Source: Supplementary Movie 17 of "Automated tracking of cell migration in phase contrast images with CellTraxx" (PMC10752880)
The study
The authors present CellTraxx, software that finds and tracks unlabelled cells in phase contrast time-lapse series, and test it on several human cell lines in different migration assays.

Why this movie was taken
It is the unstimulated condition (no hepatocyte growth factor, HGF) of a wound healing experiment with PC-3 cells, a human prostate adenocarcinoma line; a companion movie shows HGF-stimulated cells. A confluent layer in a 96-well plate was scratched, washed once and imaged in an Incucyte S3 with a 10X objective. Single panel, phase contrast, no fluorescent label. CellTraxx was run in its wound healing mode, meant to track cells at the wound edges; crop margins are set just outside the wound (the thin rectangle is probably this region). Coloured dots mark cells in valid tracks and coloured lines show the path so far; colours only separate tracks. Cells without a dot are not in a valid track. One frame every 5 min; the figure legend says 14 h, which fits 169 frames, but the movie legend says 15 h. No clock is printed. Scale bar 100 µm.

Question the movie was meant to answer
How do unstimulated PC-3 cells at the edges of a scratch behave over time, and how do the software's tracks follow them?

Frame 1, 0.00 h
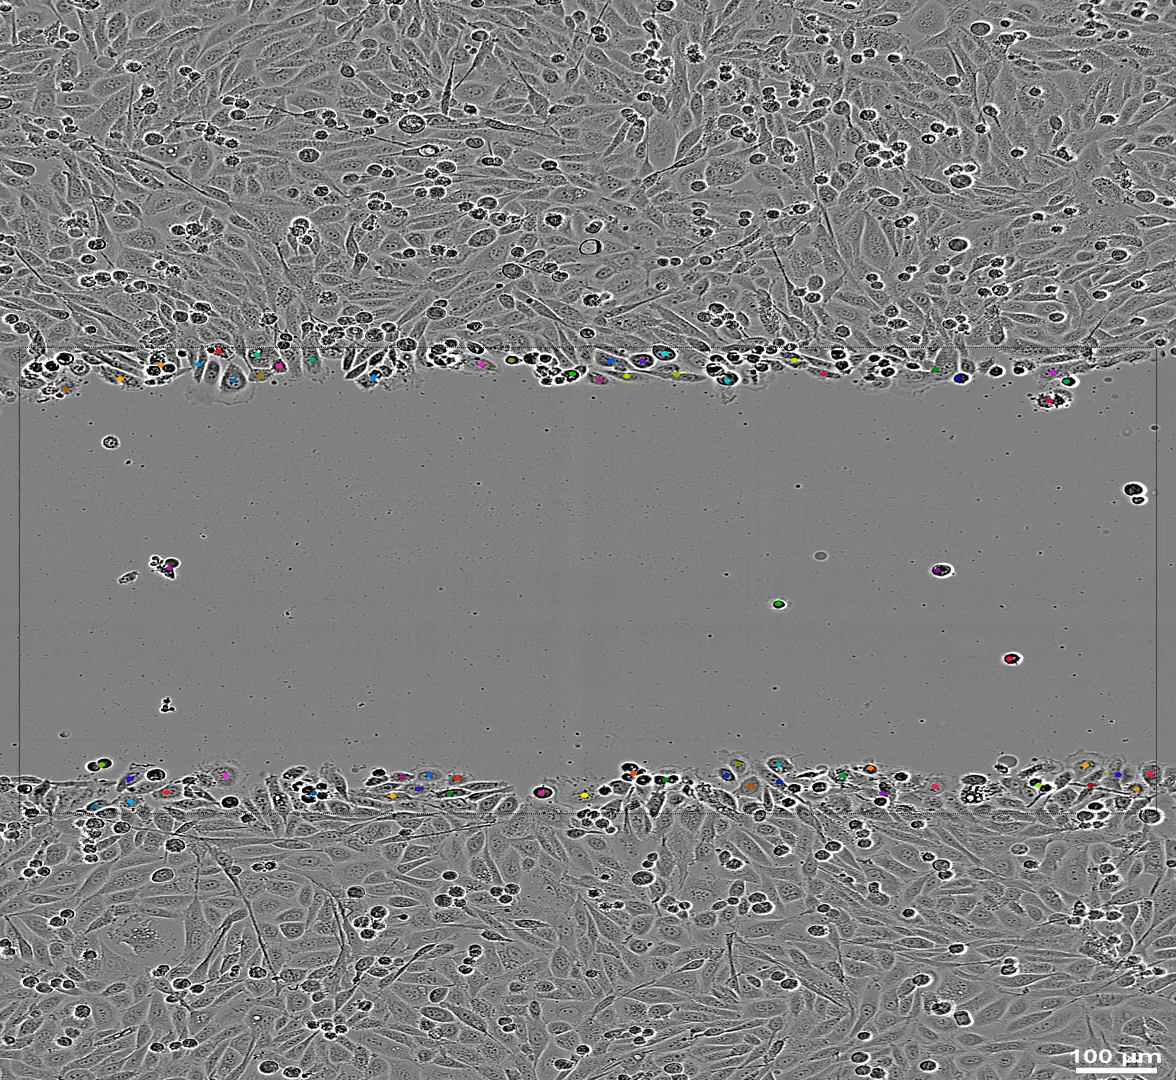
These PC-3 prostate carcinoma cells form a crowded, mostly spindle-shaped sheet on either side of a cell-free strip several hundred micrometres wide. Scratching removes neighbours from one side of each border cell, relieving contact inhibition. In other wounded layers, such cells typically polarise toward the gap: Rac- and Arp2/3-driven actin assembly extends a lamellipodium, integrin adhesions grip the substrate, and myosin II pulls the body forward. PC-3 cells are reported to have weak cadherin-catenin junctions, so they may advance as a loose front or as individuals. Without added HGF, the ligand that activates the receptor MET, the experiment measures baseline motility, driven by free space and whatever signals the cells and medium supply.

The wound is still fully open. Both margins are ragged, but some border cells have already spread thin, ruffled fringes onto the bare surface, so protrusion has probably begun. Many refractile, rounded cells sit on or in the sheet; some may be dividing, others weakly attached, damaged or dying, which one frame cannot separate. A few rounded cells and clumps lie within the gap, probably scratch survivors or washed-in cells. Several carry track markers, so not every track will report migration from the wound edge.

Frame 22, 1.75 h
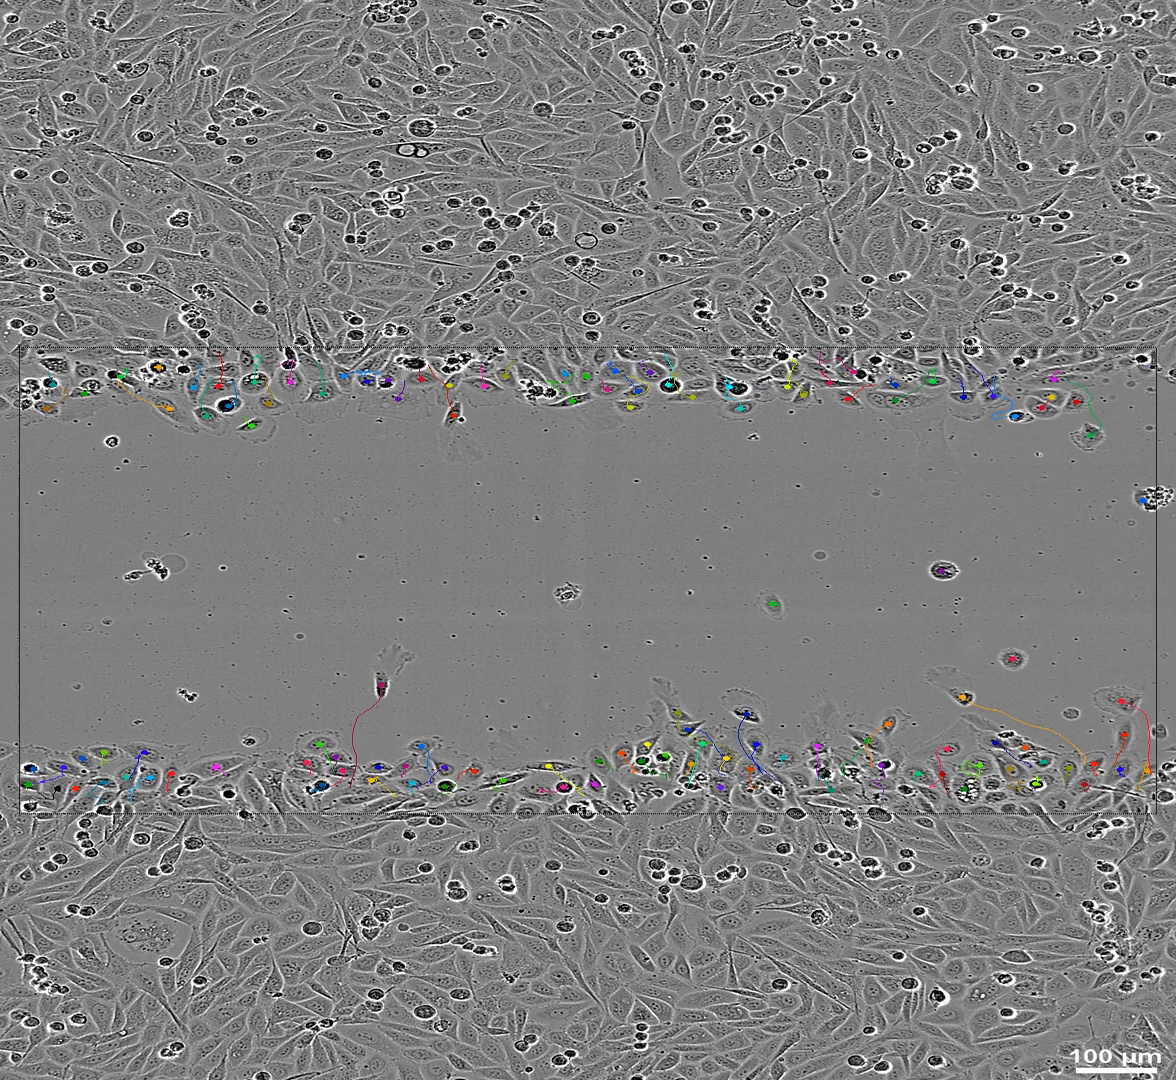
The border cells have gone from protruding to migrating, but as a loose, uneven front. Broad, thin lamellipodia now precede many cell bodies, and both margins have gained roughly 30-40 µm. At the lower margin several cells have broken away. One track runs roughly 120 µm into the gap, and another, longer still, slants along the wound. Such separation supports weak cell-cell coupling and shows that free space, without added HGF, permits fast single-cell motility, probably by Rac-driven protrusion with actomyosin retraction of the rear.

Fewer rounded cells crowd the margins, probably because some have reattached and spread while others were lost. In the gap, two isolated rounded cells have flattened, so they were viable and re-formed adhesions. The two cells of a doublet near the border of the tracked region part in fate: the smaller flattens within the first half hour, while the larger stays round until 0.83 h, then breaks abruptly into a boiling cluster of blebs or fragments. That suggests apoptosis, though a strongly blebbing division is not excluded. A clump elsewhere carries a large, clear bleb. One spread upper-edge cell rounded up by 0.83 h and remains so, possibly entering mitosis, though no division is visible.

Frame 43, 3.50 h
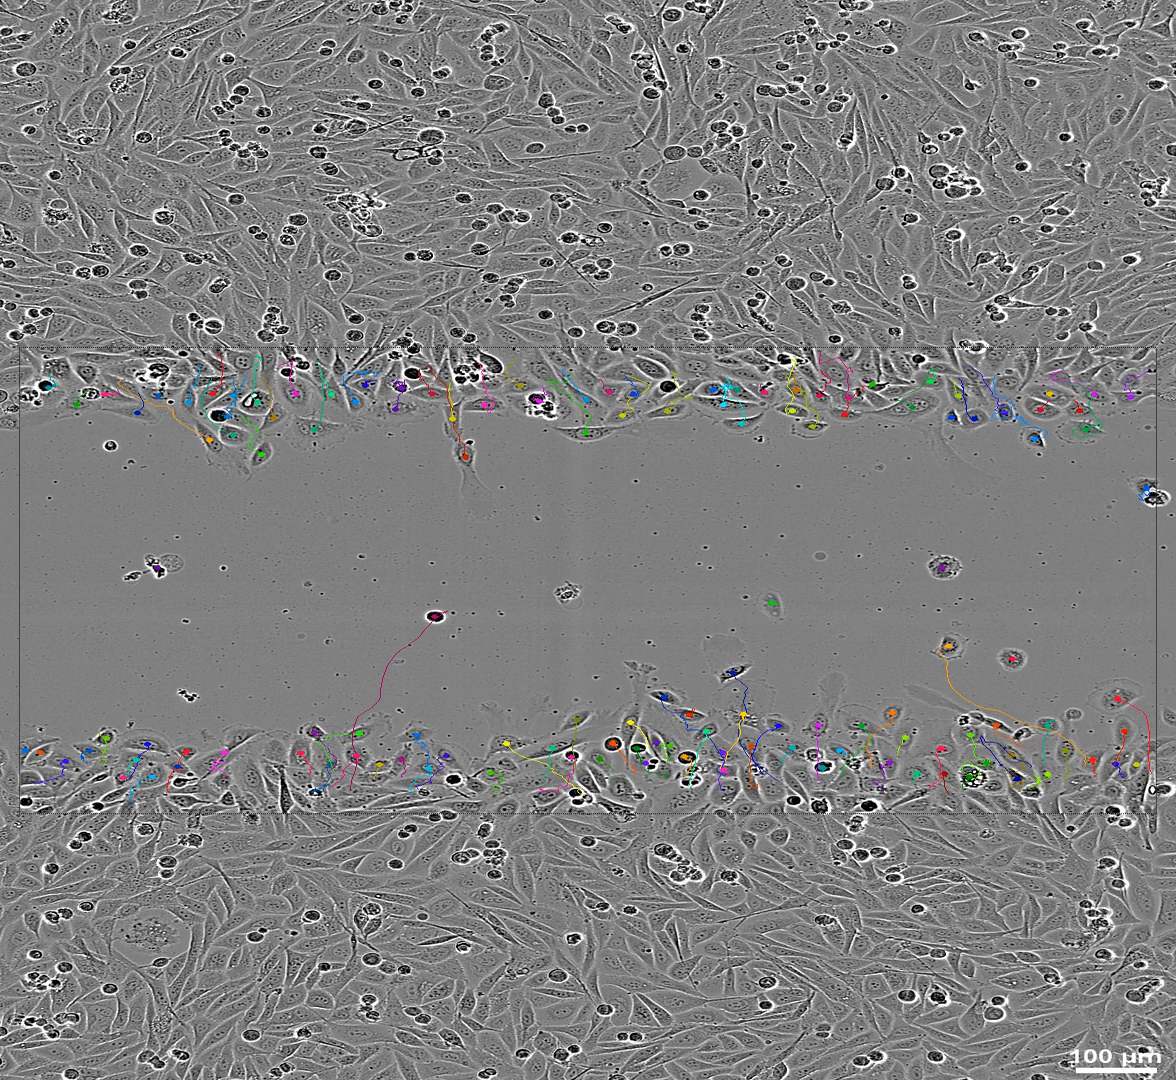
The border cells keep migrating, but a few pioneers outpace the front, which gains only a few tens of micrometres. At the upper margin, a leader behind a long lamellipodium advances about 50 µm with a second cell close behind, probably through residual adhesion or contact guidance. At the lower margin, a fan-shaped leader also has a spread cell behind it. So coupling is weak but may not be absent.

The farthest lone cell travels roughly 120 µm by 2.9 h, then loses its polarised shape and rounds up by 3.17 h. It may be entering mitosis, or losing adhesion; no division is visible yet. Another breakaway cell turns from moving along the wound to moving into it, so persistence varies. Isolated flattened cells inside the gap hardly move: free space alone does not guarantee migration without stable front-rear polarity.

One upper-edge cell stays rounded throughout without dividing, making ordinary mitosis less likely.

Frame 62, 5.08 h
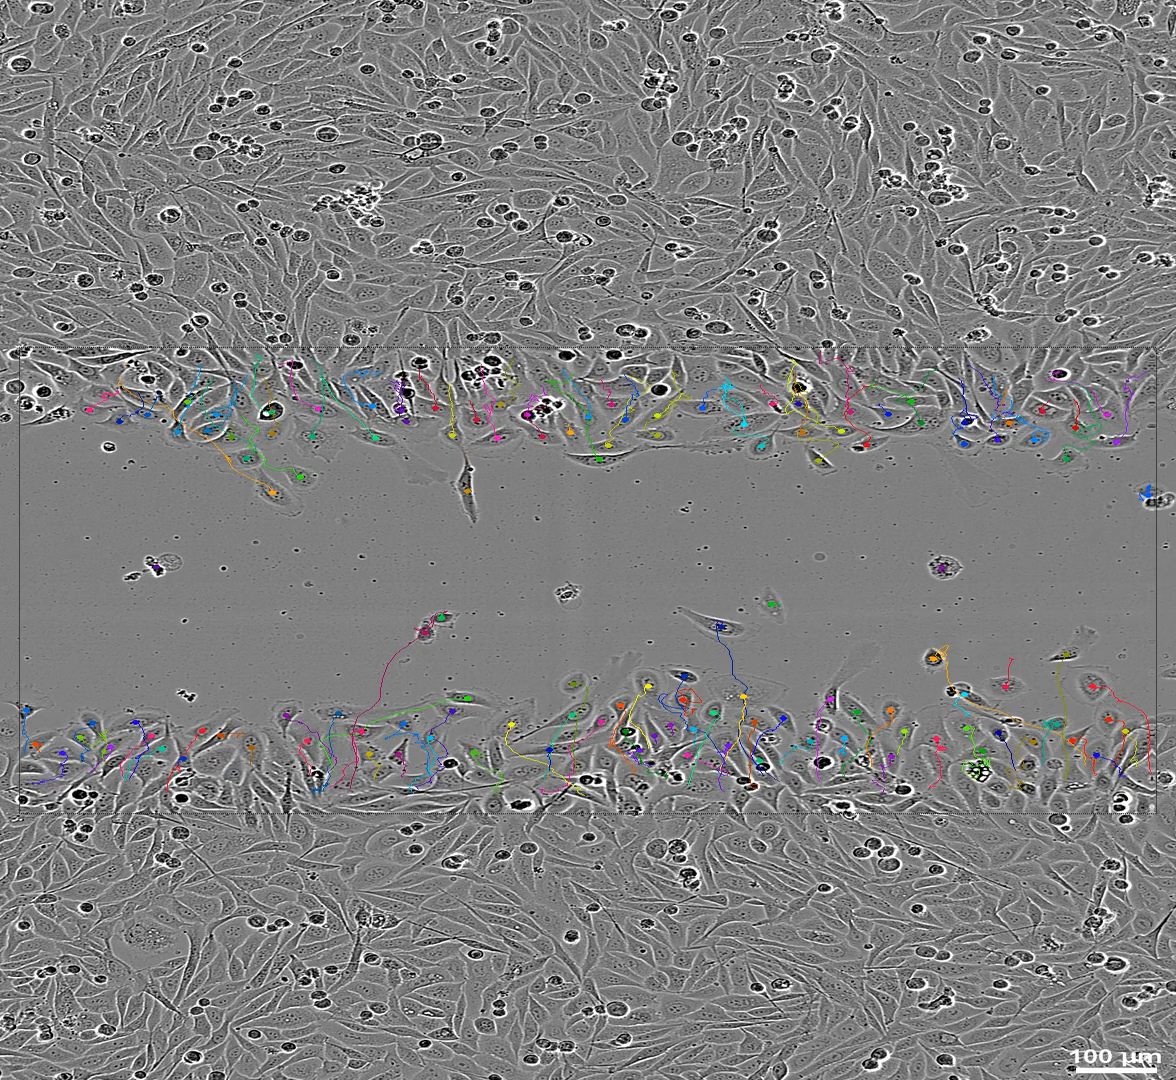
The lone pioneer in the gap divides, settling an earlier question: its rounding was mitotic. It is still one round cell at 3.83 h and a touching pair by 3.92 h. Both daughters then flatten beside each other, probably rebuilding integrin adhesions. Migration pauses, and gap filling gains a cell from proliferation. The mother's track continues in one daughter while the other starts a new one. By contrast, the upper-edge cell that had been round since 0.83 h flattens from about 4.75 h without visibly dividing. Its long rounding therefore probably reflected poor attachment or a failed mitosis.

Elsewhere, advance stays uneven, with each margin gaining about 20-30 µm. A leader at the upper margin travels about 100 µm, with a neighbour trailing. The long-lamellipodium leader stretches until about 4.6 h, then narrows to a spindle as its broad tip withdraws, probably through protrusion collapse and actomyosin contraction; the software starts a new track for it. At the lower margin, the fan-shaped leader separates from its follower and elongates, again indicating weak coupling. One breakaway cell rounds up, perhaps for mitosis. A previously static isolated cell crawls about 30 µm toward the sheet, so free space does not fix direction.

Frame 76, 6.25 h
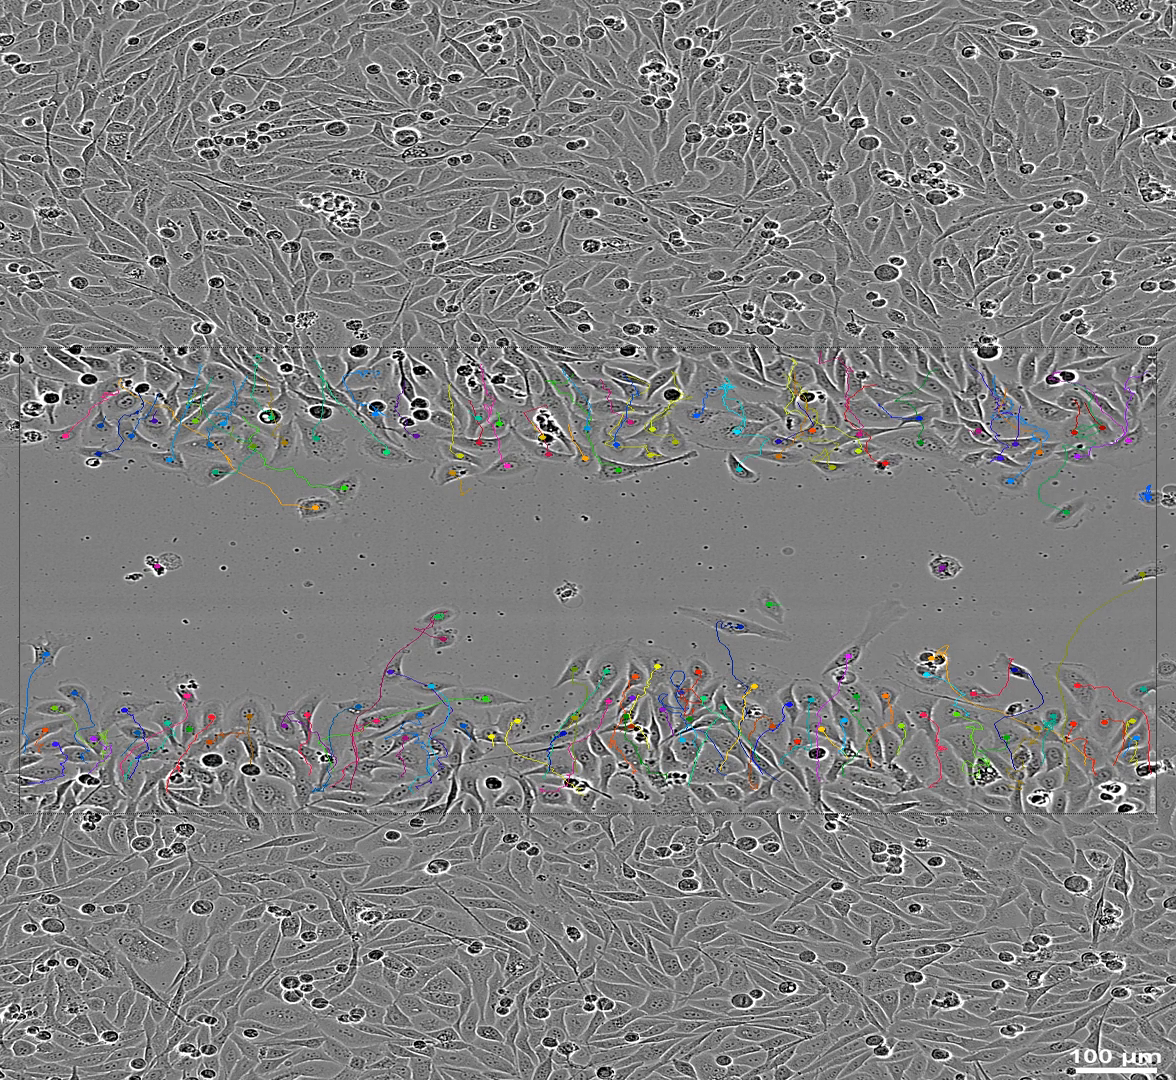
Both margins keep advancing, each by about 25-30 µm, while the pioneers ahead of them move fast but keep changing direction, so much of their extra motility does not close the wound. A breakaway cell from the lower margin curves about 130 µm in 1.2 h, partly along the gap. The two leading upper-edge cells travel about 50 µm mostly parallel to the margin, staying close through contact guidance or weak adhesion. Farther along the edge, another cell detaches and advances about 60 µm. The former long-lamellipodium leader shortens and retreats to the sheet, suggesting that its leading protrusion lost stability and front-rear polarity reset.

The lower-edge breakaway that rounded up is a single smooth sphere until 5.92 h and a touching pair at 6.00 h, so its rounding was very likely mitotic. A neighbour crawling out of the sheet reaches it at the same time with its own track, so the cluster of rounded bodies is not made of its progeny alone. Nearby, a cell extends a very long lamellipodium as its body follows by about 55 µm, consistent with protrusion preceding actomyosin-driven translocation. The earlier daughters have spread but barely travel, so the pause after division persists.

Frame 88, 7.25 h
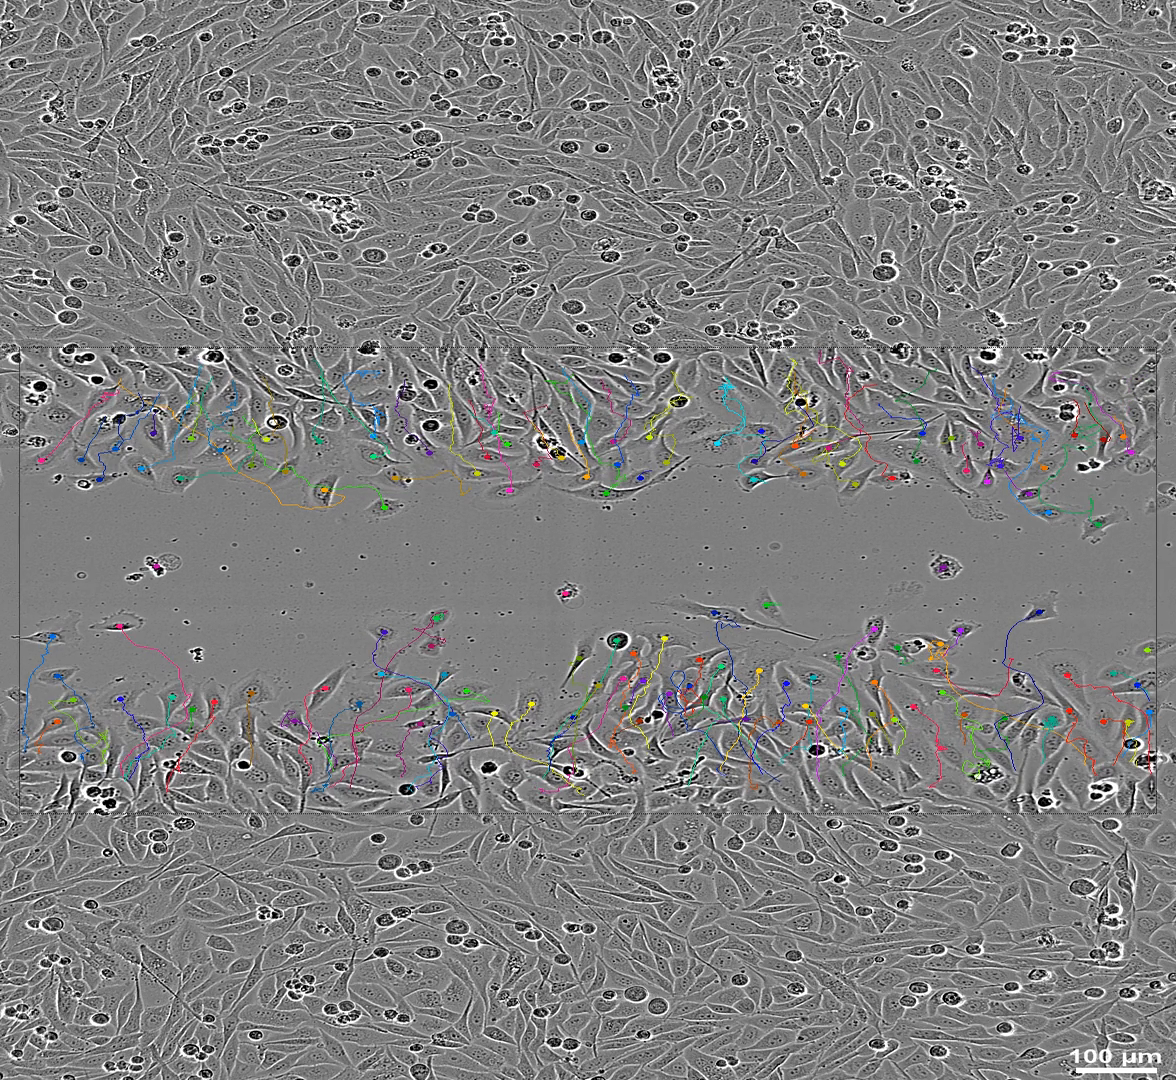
The wound keeps filling through individual migration plus division, behind a front that stays ragged: the upper margin gains roughly 20 µm and the lower about 30-50 µm. The pair formed by the rounded lower-edge breakaway flattens and moves apart, each daughter with its own track by 6.42 h and one already spindle-shaped by 7.25 h, which confirms division. These progeny spread quickly, whereas the earlier daughters still barely travel, so post-division pauses vary. Another lower-edge cell has just rounded up, possibly for mitosis.

The cell behind the very long lamellipodium keeps following it, its body moving roughly another 40 µm. The sheet between body and tip thins until only faint edges join them at about 7.1 h, while the tip stays spread. The extension therefore still guides translocation, though its thin link suggests weak mechanical coupling between front and body. Nearby, a compact pioneer advances about 60 µm into the gap.

The two upper-edge leaders draw together, then separate as one turns back. This fits contact inhibition of locomotion, which in PC-3 cells is reported to depend on EphA2/EphA4 and RhoA (PMC4058079), and argues against lasting adhesion. The curving breakaway's track disappears as it leaves the tracked region, so this loss does not mean it stopped.

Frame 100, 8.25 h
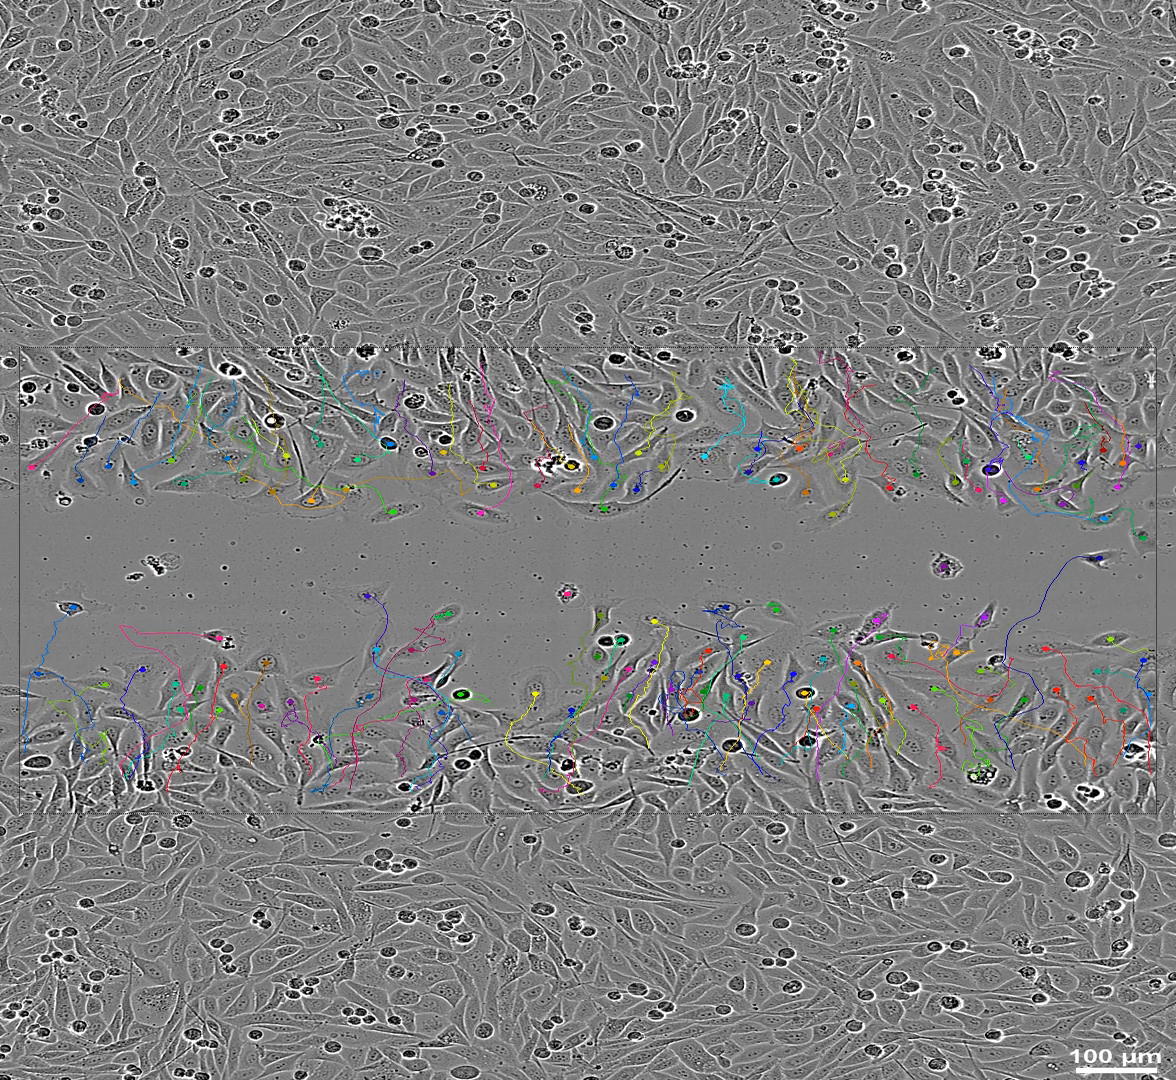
The margins keep closing at about 20-25 µm per hour each, so the sheet follows while rapid crawlers and cell division continue ahead of it. The compact pioneer from the lower edge travels about 100 µm, first into the gap and then turning along it, to within about 50 µm of the opposite border cells. Another lower-edge breakaway runs more than 100 µm almost parallel to the margin and back to the sheet, so its speed adds little to closure.

The lower-edge cell that had rounded up by 7.25 h remains single at 7.92 h and is a touching pair by 8.08 h, confirming mitotic rounding. Several other cells on both sides newly round up, probably entering mitosis.

The cell with the very long lamellipodium stretches into a spindle pressed up to the spread tip by 7.5 h. The extension then shortens, and the body gains only about 10 µm before drawing back slightly by 8.25 h, consistent with weak front adhesion yielding to actomyosin tension.

